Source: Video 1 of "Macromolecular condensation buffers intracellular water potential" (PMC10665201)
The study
The authors ask how cells cope with rapid changes in temperature and in the osmotic strength of their surroundings, both of which affect how much free water is available inside the cell. They examine proteins in solution and in living cells.

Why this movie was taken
It follows one living human SH-SY5Y cell transiently expressing FusLC–GFP, the disordered N-terminal region of FUS fused to GFP, a common model for protein phase separation. The cell sits on fibronectin-coated glass in a dual-layer microfluidic chip that can change temperature (37 or 20 °C) and medium (isoosmotic, 325 mOsm/L; hypoosmotic, 162.5 mOsm/L, made by diluting with water) independently. Left: diagram of the conditions. Middle: the cell. Right: enlargement of the white square. Colour shows GFP intensity, from dark (low) to pale (high). Labels above give the current condition. Spinning-disk confocal, maximum projections of 21 planes 0.5 µm apart. The printed clock runs from 0 to 750 s. Scale bars 10 µm (middle) and 1 µm (right).

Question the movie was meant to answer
Does the distribution of FusLC–GFP within a single cell depend on temperature and external osmolarity, and if so, how?

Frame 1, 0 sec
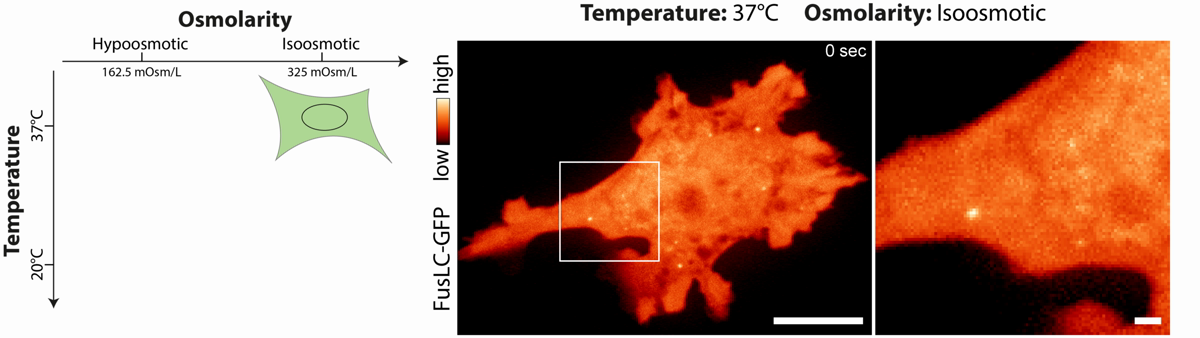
This SH-SY5Y cell, a human neuroblastoma line, is spread on fibronectin with broad lamellar protrusions and one long process, and it is expressing FusLC–GFP. The FUS low-complexity region is a flexible chain rich in serine, tyrosine, glycine and glutamine. In other work, weak, reversible contacts between such chains, many involving tyrosine, let them condense into droplets once concentration exceeds a saturation threshold [PMC5704491]. Purified FUS LC phase-separates on cooling, at transition temperatures between 20 and 40 °C [PMC11451737]. Condensing also means exchanging protein–water contacts for protein–protein ones, so the availability of free water should matter. The chip can test both: cooling alters chain interactions and water's behaviour, while hypoosmotic medium drives water across the membrane, diluting the cytosol and increasing free water.

At 37 °C in isoosmotic medium, most FusLC–GFP appears dispersed: signal fills the cell body and process, with no obvious nuclear boundary. Small round dim areas are probably organelles or vacuoles that exclude the protein, and the larger central one may be a nucleolus. A few compact puncta, including one at the base of the process, and several fainter specks, some in a row where the process joins the cell body, show that some protein is already concentrated locally. They could be small condensates, aggregates or protein on vesicles; whether they respond reversibly will help distinguish these.

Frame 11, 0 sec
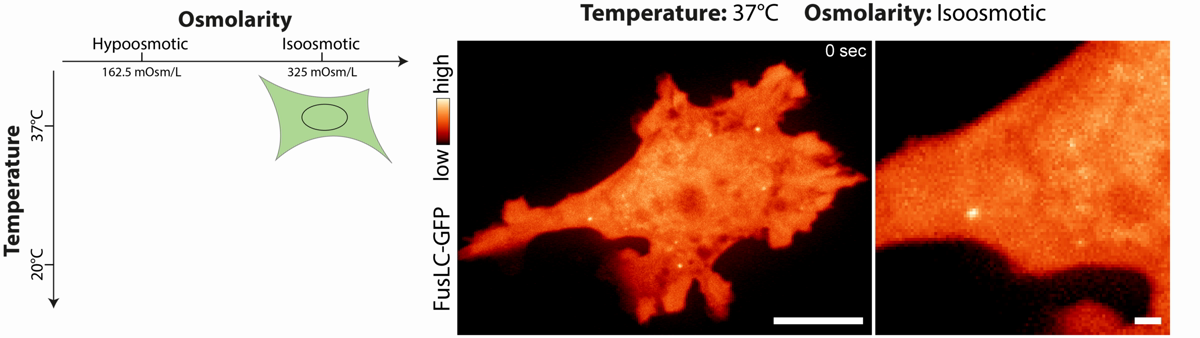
The cell has not changed: the clock still reads 0 s at 37 °C in isoosmotic medium, so no biological time has passed. FusLC–GFP remains mostly dispersed through the cell body and process, and the same few puncta sit in the same places. This is still the baseline, and it says nothing yet about whether the puncta are stable or exchange protein with their surroundings.

It does set up what to look for. If this cell's dispersed pool lies close to its saturation threshold, cooling should probably produce many new puncta throughout the cytoplasm while the signal between them dims. If the existing puncta are aggregates or vesicle-bound protein, they should probably stay much the same when temperature or osmolarity changes.

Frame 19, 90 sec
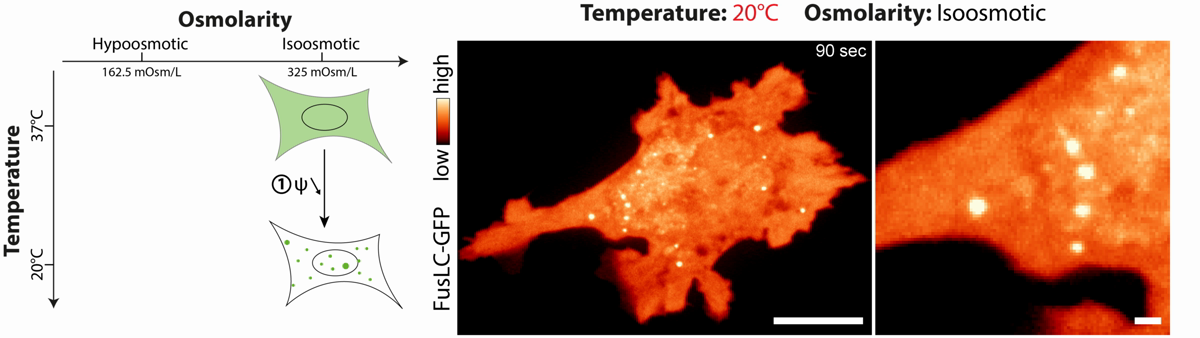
Cooling to 20 °C makes FusLC–GFP condense. By 30 s bright compact puncta stand in the process, in the lamellae and in a row where the process joins the cell body. Most grow at sites that already held a faint speck at 37 °C; the three main row puncta roughly double in contrast in the first 30 s. Cooling therefore seems to enlarge small existing assemblies, or fill favoured sites, more than it scatters condensates at random. Several brighten further by 60 s and little changes in them by 90 s. New synthesis could hardly act in 30 s, and the cell outline barely changes, arguing against concentration by shrinkage. Existing protein has probably moved further above its saturation threshold as chain–chain contacts became favoured over contacts with water. The diagram labels this step as a fall in water potential (ψ), meaning less free water, but cooling alone cannot separate that from direct effects on the chains.

The punctum at the base of the process recruits protein too, so it is unlikely to be an inert aggregate. The expected dimming between puncta is absent; the dispersed signal rises by about a tenth in the cell body and more in the lamellae. Probably only a small fraction condensed, and brighter GFP or a focus change on cooling could mask a loss.

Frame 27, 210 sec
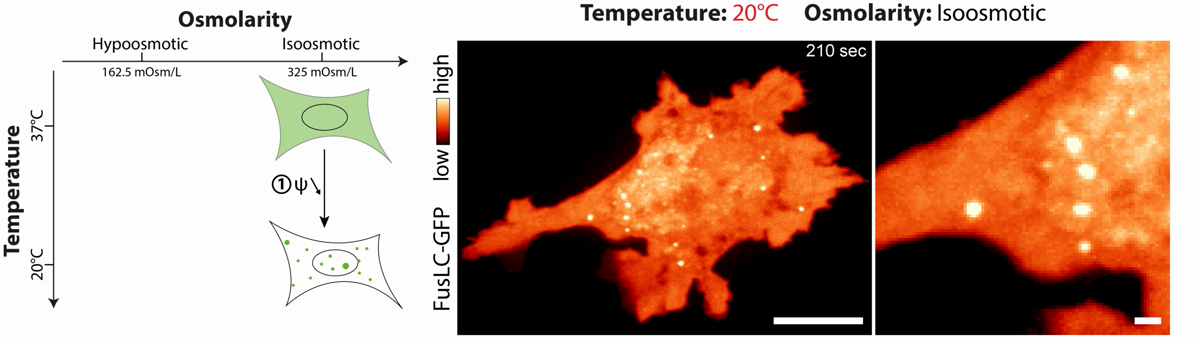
With the cell held at 20 °C in isoosmotic medium, the bright FusLC–GFP condensates persist near a plateau, while the cytoplasm beside the nucleus keeps brightening. From 90 to 210 s the same puncta remain at the base of the process and in the row beside it. No clear new bright ones form, and none dissolves. The condensed and dispersed pools may be near balance, though a steady image cannot show exchange. Arrested, gel-like puncta would look the same.

The granular perinuclear cytoplasm gains about 6% in signal while the probable nucleus gains about 1%, so a nuclear border is now clear. Bleaching would act the other way. The gain may be many condensates too small to resolve, or cytoplasm drawn inward as the lamellae retract slightly; the cell's projected area falls by only 1–2%.

Neighbouring puncta in the row shift only slightly and do not merge. In other cells, stress-induced condensates can be held at the endoplasmic reticulum [PMC12262303], and purified FUS LC formed directly in the cold, at 15 °C or below, can show arrested coalescence [PMC8811844]; either could explain this. The brightest puncta saturate the display, so small changes in their content would be missed. Reversibility remains untested.

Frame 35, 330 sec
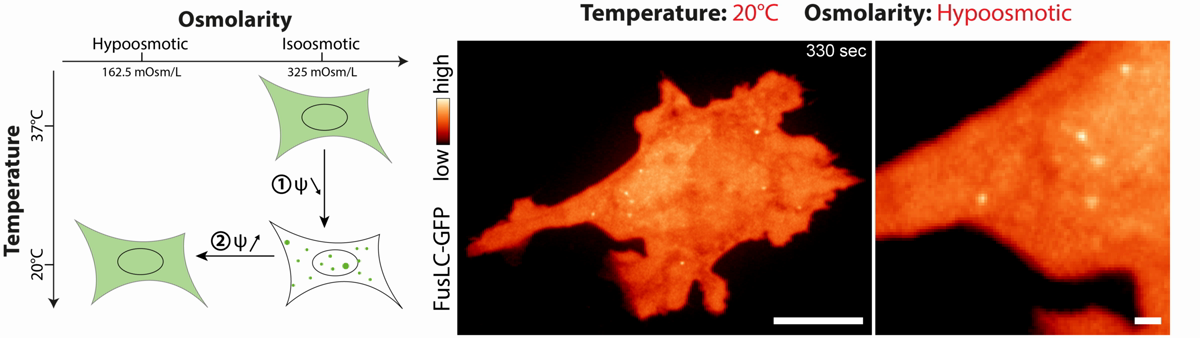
Hypoosmotic medium is dissolving the FusLC–GFP condensates even though the cell stays at 20 °C. They hold steady to 270 s. By 300 s, when the label changes, some have shrunk, while others still look almost full. By 330 s the main puncta have lost about half of their contrast; several are gone, but the row, the process punctum and one bright lamellar punctum remain distinct. Sites therefore dissolve at different rates, perhaps because larger condensates have more protein to lose. The process punctum shrinks in place, without visibly splitting or leaving, so its protein is probably returning to the dispersed pool. This makes the gel-like arrest I left open unlikely, at least for most of the condensed protein.

The granular excess in the perinuclear cytoplasm smooths out and dims too, by about 10% from 270 s, against about 4% in the nucleus. Bleaching should not pick out puncta and this region, and the projection makes focus loss unlikely.

Water entering the cell probably frees more water to hydrate the chains, offsetting the effect of cooling (ψ rises in the diagram). It also dilutes protein, ions and crowders, which could pull FusLC–GFP below saturation. The outline does not expand, but swelling in height would be hidden here, so the movie cannot separate these causes.

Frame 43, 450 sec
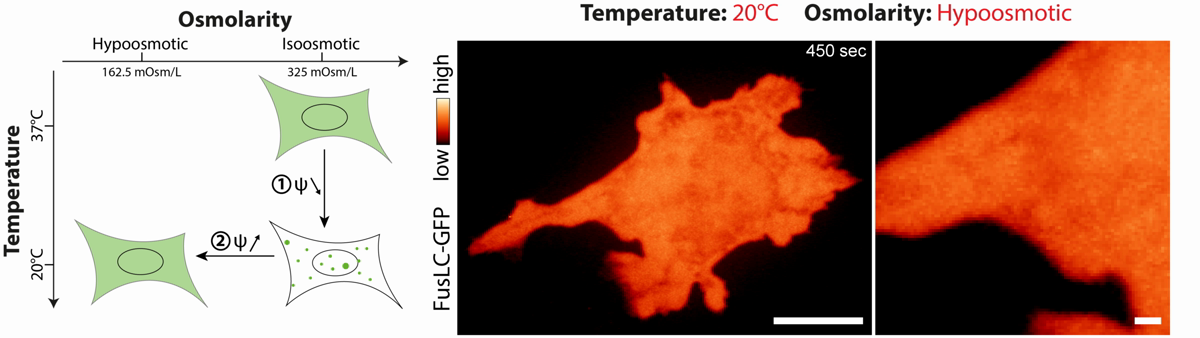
Continued hypoosmotic exposure completes the dissolution: FusLC–GFP is now dispersed throughout the cell, still at 20 °C. The lamellar and process puncta have almost all faded by 360 s; the last traces, in the row beside the process, are barely detectable by 390–420 s and gone by 450 s. The loss takes roughly two minutes, slower than condensation on cooling. Water movement alone is probably not the limit, since in the study's companion movie a hyperosmotic shock condenses FusLC–GFP in U2OS cells within about 30 s; medium exchange in the chip may set the pace.

Even the puncta present at 37 °C have disappeared, including the one at the base of the process, making stable aggregates unlikely and favouring reversible condensates. Halving the osmolarity has therefore more than offset the cooling, leaving fewer visible assemblies than at the start.

The dispersed signal falls unevenly: by about 16% in the perinuclear cytoplasm, 10% in the nucleus and little in the lamellae. The nuclear border fades, as expected if swelling dilutes the thick cell body or if unresolved condensates there also dissolve. Bleaching may add to this but would be more even. In many cells, swelling triggers ion export and volume recovery within minutes, but no puncta are returning yet.

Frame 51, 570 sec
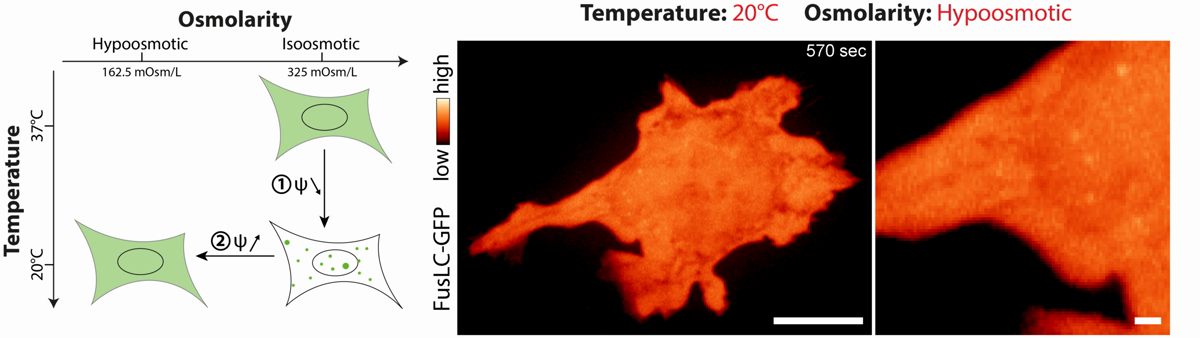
FusLC–GFP stays dispersed for most of this interval, then starts to condense again. From 450 to 540 s the cell holds an almost even signal at 20 °C in hypoosmotic medium, so low osmolarity keeps the protein below saturation despite the cold. The perinuclear signal keeps falling slowly, by about 6%, so there is no sign yet that the cytosol is regaining concentration.

At 570 s the trend reverses in one step: the cell body brightens by 3–4% and faint, compact puncta appear where the process joins it, at the same places as the earlier row. Protein is being recruited to favoured sites as the cytosol drifts back toward saturation. The cell could be exporting ions and losing water, as in regulatory volume decrease, or the chip could already be returning to isoosmotic medium before the label changes. The abrupt reversal after steady dimming favours the external change. In other cells, condensates of a different protein, MxA, do re-form spontaneously in 90–175 mOsm medium, but only 7–15 min after dissolving [PMC9655878]. A single time point cannot decide. The outline barely changes, so water loss is not directly visible.

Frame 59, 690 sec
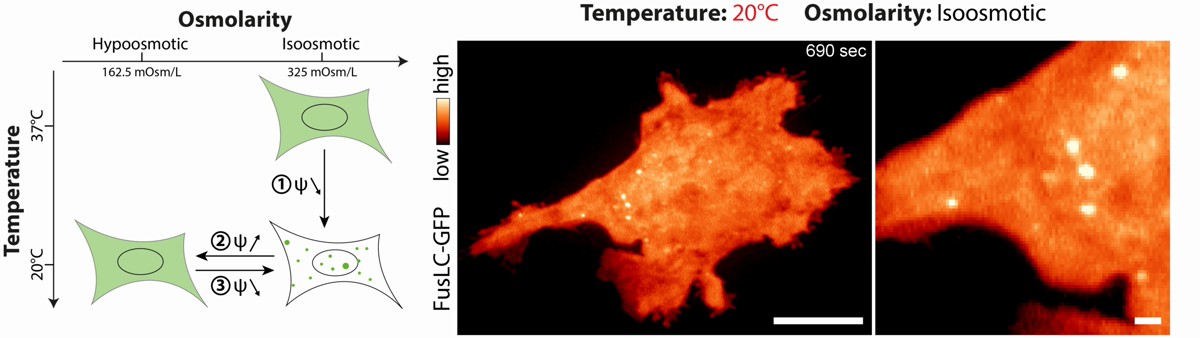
Returning to isoosmotic medium at 20 °C makes FusLC–GFP condense again, so a single cell can form, dissolve and re-form these puncta. The faint spots seen at 570 s persist and brighten in place by 600 s, when the label changes, and are strong by 630–660 s. They were therefore real early condensates, and their rapid growth around the switch favours the medium change over volume recovery alone as the main driver. Two puncta in the process, one near its base and one farther out, emerge by 660 s and are bright by 690 s, so sites nucleate at different times. The lamellar sites that were bright before the hypoosmotic step stay weak or empty. Growth is by recruitment, with no visible fusion.

The dispersed signal rises too, by about a quarter in the perinuclear cytoplasm from 540 s and less in the nucleus, and that cytoplasm turns granular again. Water is probably leaving, concentrating FusLC–GFP and crowders while reducing free water. From 600 s fine threads fringe the cell edge, perhaps retraction fibres left as it shrinks. If the cell lost ions during hypoosmotic exposure, it could now overshoot below its original volume. The movie cannot separate hydration from concentration.

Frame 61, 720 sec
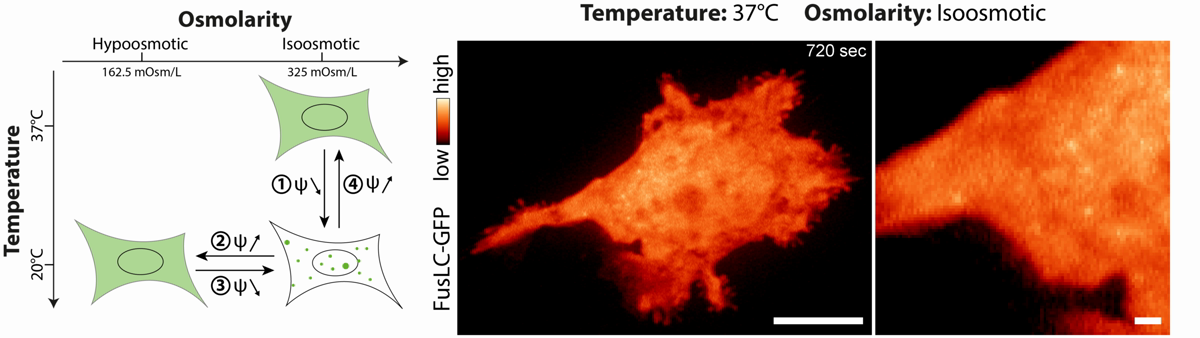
Warming to 37 °C dissolves most of the condensed FusLC–GFP within one 30 s step, although the medium stays isoosmotic. The bright row where the process joins the cell body shrinks to faint specks in the same places, and the punctum near the base of the process also survives only faintly. These could be condensates caught partway through dissolving or small assemblies that are stable at 37 °C. The dispersed signal in the cell body falls only about 5%, so bleaching is not the cause.

This is much faster than the roughly two minutes hypoosmotic medium needed, probably because heat reaches the cytosol quickly while dilution waits on medium exchange and water entry. With no hypoosmotic dilution here, warmth itself probably favours chain–water over chain–chain contacts, raising the saturation threshold. The diagram labels this as ψ rising, but a direct effect on the chains would look the same.

All the lamellae and the outer process dim far more than the body, many by 20–50%, the reverse of their brightening on first cooling. A thermal shift in focus probably contributes, though thinning or retraction of these regions could look similar. The edge threads and dim organelle-like areas stay crisp and the cell body stays bright, so the loss of puncta there is real dissolution.

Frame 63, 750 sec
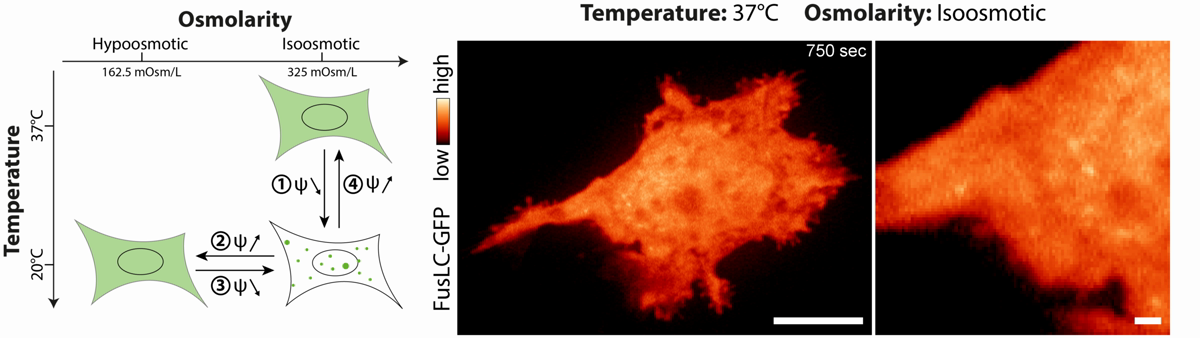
The warmed cell now holds FusLC–GFP in a largely dispersed state, close to where it began. No bright condensates return during this second 30 s at 37 °C in isoosmotic medium. The cell body keeps its signal and its dim organelle-like areas, while the row and process sites hold only faint specks.

Those specks have not clearly shrunk since 720 s, so they are probably not condensates still on their way to dissolving. In the row they have about the same contrast as at 0 s, suggesting that this cell sits near saturation at 37 °C and can keep a few small assemblies at favoured sites. In hypoosmotic medium even these were lost.

The cell has not fully returned to its starting state. The lamellae have not recovered their signal: they dim a little further, to well below their 0 s level, and the process tip draws back. Because the temperature and medium now match the start, focus or lasting retraction of the thin edges could explain this better than the condition itself.

Across the movie, cooling condensed the protein, and either lower osmolarity or warming dispersed it. Opposite changes can therefore compensate, as expected if both act through free water, although direct thermal effects and dilution remain possible.

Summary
FusLC–GFP moves reversibly between two forms: its disordered chains either stay dispersed in the cytosol or gather into condensates, depending on how strongly chain–chain contacts compete with chain–water contacts. At 0 s (37 °C, isoosmotic) most protein is dispersed, with a few small puncta and fainter specks. Cooling to 20 °C makes bright condensates by 30 s, mostly where specks already existed; they hold near a plateau to 270 s while the perinuclear cytoplasm slowly brightens. Hypoosmotic medium, still at 20 °C, shrinks them from 300 s, halves their contrast by 330 s and leaves none visible by 450 s, including the original puncta. Faint condensates reappear at 570 s, just before the isoosmotic label at 600 s, and are bright by 630–690 s. Rewarming reduces them to faint specks within one 30 s step (720 s), and the cell stays largely dispersed at 750 s. The speed, and the recovery after complete loss, point to redistribution of existing protein rather than synthesis or stable aggregation. Water entry probably disperses the protein by hydrating the chains, diluting them and cytosolic crowders, or both.

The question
Yes: in this cell the distribution depends on both temperature and osmolarity, reversibly, and the movie shows this clearly. Cooling condenses FusLC–GFP (0 versus 90 s) and warming disperses it (690 versus 750 s), both in isoosmotic medium. At constant 20 °C, lowering osmolarity disperses it (270 versus 450 s) and restoring osmolarity condenses it again (450 versus 690 s). Halving osmolarity more than offsets the cooling, since even the specks present at 37 °C vanish.

The mechanism is only partly answered. Free water was not measured, so hydration cannot be separated from dilution or direct thermal effects on the chains. Hypoosmotic medium at 37 °C was not tested, and this is one overexpressing cell.

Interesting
First, condensates return to nearly the same places. Three puncta of the row beside the process are faint specks at 0 s, bright at 90 s, invisible at 450 s, bright again at 690 s and faint at 750 s. Fixed structures or submicroscopic seeds may nucleate them; in other cells, stress-induced condensates are held at the endoplasmic reticulum [PMC12262303]. I am confident of the recurrence, not the cause. Repeated cycles with organelle markers would test it.

Second, re-formation is uneven. The row fully recovers by 690 s, but the lamellar puncta that were bright at 90 s are missing or faint. The cell may retain altered ion, crowder or volume conditions, or lamellae may need more time; bleaching or focus could contribute. Confidence is moderate. Longer holds and repeated cooling without osmotic change would help.

Third, the perinuclear cytoplasm brightens relative to the nucleus in the cold, evens out in hypoosmotic medium and brightens again afterwards. It may hold condensates too small to resolve, or its water content may change; a soluble reference protein and super-resolution imaging would separate these.

Fourth, the edge is fringed from 600 s, and the lamellae dim sharply on warming. A volume overshoot after ion loss could retract the edge, but the dimming mirrors a brightening on first cooling, so a thermal focus shift probably contributes. Three-dimensional volume measurements with ion-channel (VRAC) inhibition would test it.

